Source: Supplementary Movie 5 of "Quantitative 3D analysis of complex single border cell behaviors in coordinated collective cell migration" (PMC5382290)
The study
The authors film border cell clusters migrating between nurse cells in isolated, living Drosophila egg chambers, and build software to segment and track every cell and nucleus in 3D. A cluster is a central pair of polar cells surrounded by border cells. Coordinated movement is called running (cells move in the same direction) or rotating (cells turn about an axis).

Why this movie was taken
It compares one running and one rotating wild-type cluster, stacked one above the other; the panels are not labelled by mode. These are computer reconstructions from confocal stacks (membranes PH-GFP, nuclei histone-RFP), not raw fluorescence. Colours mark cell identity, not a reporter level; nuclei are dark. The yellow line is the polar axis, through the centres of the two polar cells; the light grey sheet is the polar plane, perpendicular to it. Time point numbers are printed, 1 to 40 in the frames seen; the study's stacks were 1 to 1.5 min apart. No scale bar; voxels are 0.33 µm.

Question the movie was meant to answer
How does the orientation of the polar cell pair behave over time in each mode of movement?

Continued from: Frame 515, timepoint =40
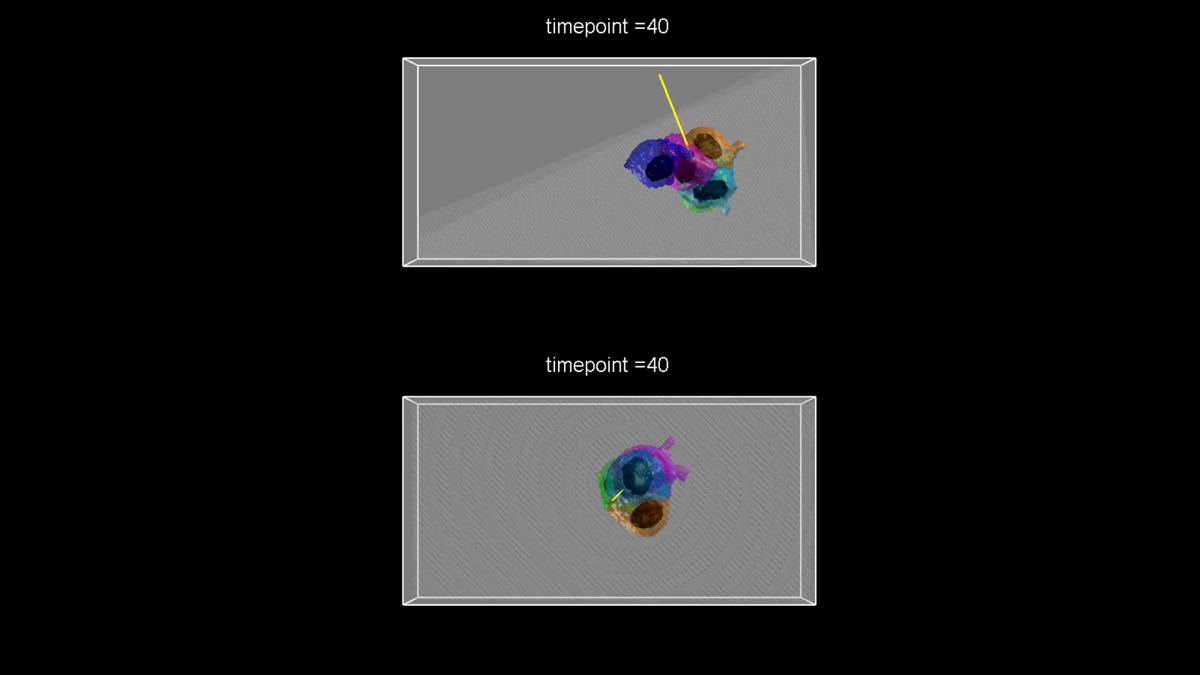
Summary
Border cells carry a non-motile polar pair between nurse cells. From other work, polar-cell Unpaired specifies border cells and supports their migration (PMC4938652), guidance receptors set Rac activity (PMC9556596), and E-cadherin supplies grip.

The upper cluster ran. It advanced fairly steadily from about timepoint 3, with brief pauses (21, 38), and kept one cell at the rear throughout. Its leader repeatedly remodelled its tip, while partial rolls shifted middle cells, especially at 12–14 and 30–37. At 37–39 the leader withdrew and swung to the flank, and a former middle cell pushed a finger forward in its place.

The lower cluster rotated. It turned almost in place until about 14, with its fastest swing in the view at 12–14, then rolled while advancing from about 15. Turning changed direction: mostly in the view at first, then about the path, and finally forward over it by 40. Cells exchanged places, so one of the rear cells of timepoint 1 was in front at 40. The polar pair often turned with the shell (8–10, 12–14, 27–30) and sometimes appeared to slip (around 11 and 26). Traction passed inward through adhesion probably explains the coupling, but neither was measured here.

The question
Yes for this pair of clusters, as a contrast of degree. In the running cluster the polar axis stays across the migration path almost throughout, mostly more than about 65° from it (closer, near 50–60°, at 2–3). It is not fixed: it drifts from a slant at 1 to nearly end-on by 21–23, then back to a slant by 38–40. In the rotating cluster the axis ranges over nearly every angle to the path. It leans about 40° from it at 1, lies across it at 3–6, swings nearer at 11–13, is across again at 17–25, comes within about 10° at 30–32, and is across once more at 40. Combining this view with an oblique view of the same clusters, the polar axis turns very roughly 10° per time point in running and 20° in rotating. Some large swings (20, 23, 24) are largely projection of a nearly end-on axis, so exact angles need the 3D coordinates. One cluster per mode cannot establish a rule or causation.

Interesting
1. Rotation did not prevent travel. Both clusters gained just under 30% of their box length, but the rotating one made about five sixths of its gain after 20. Rotation may coexist with advance or help a cluster pass an obstacle. Moderately sure, if panel scales match. Test: correlate 3D speed and angular velocity with nurse-cell junctions in many clusters.

2. The polar pair may slip within its shell. Adhesion between polar and border cells may work as a loose clutch. Low confidence, because close polar centres, projection and hidden turning could mimic slip. Test: compare 3D polar-axis rotation with shell rotation, then reduce E-cadherin in polar cells only.

3. Running allows front-cell exchange. By 40 a former middle cell shares the front with the original leader, which has dropped to the flank, while the rear cell keeps its place. Leadership may be renegotiated more freely than rear position. Fairly sure of the shift, unsure of its cause. Test: track Rac activity in each cell, and bias it with photoactivatable Rac.

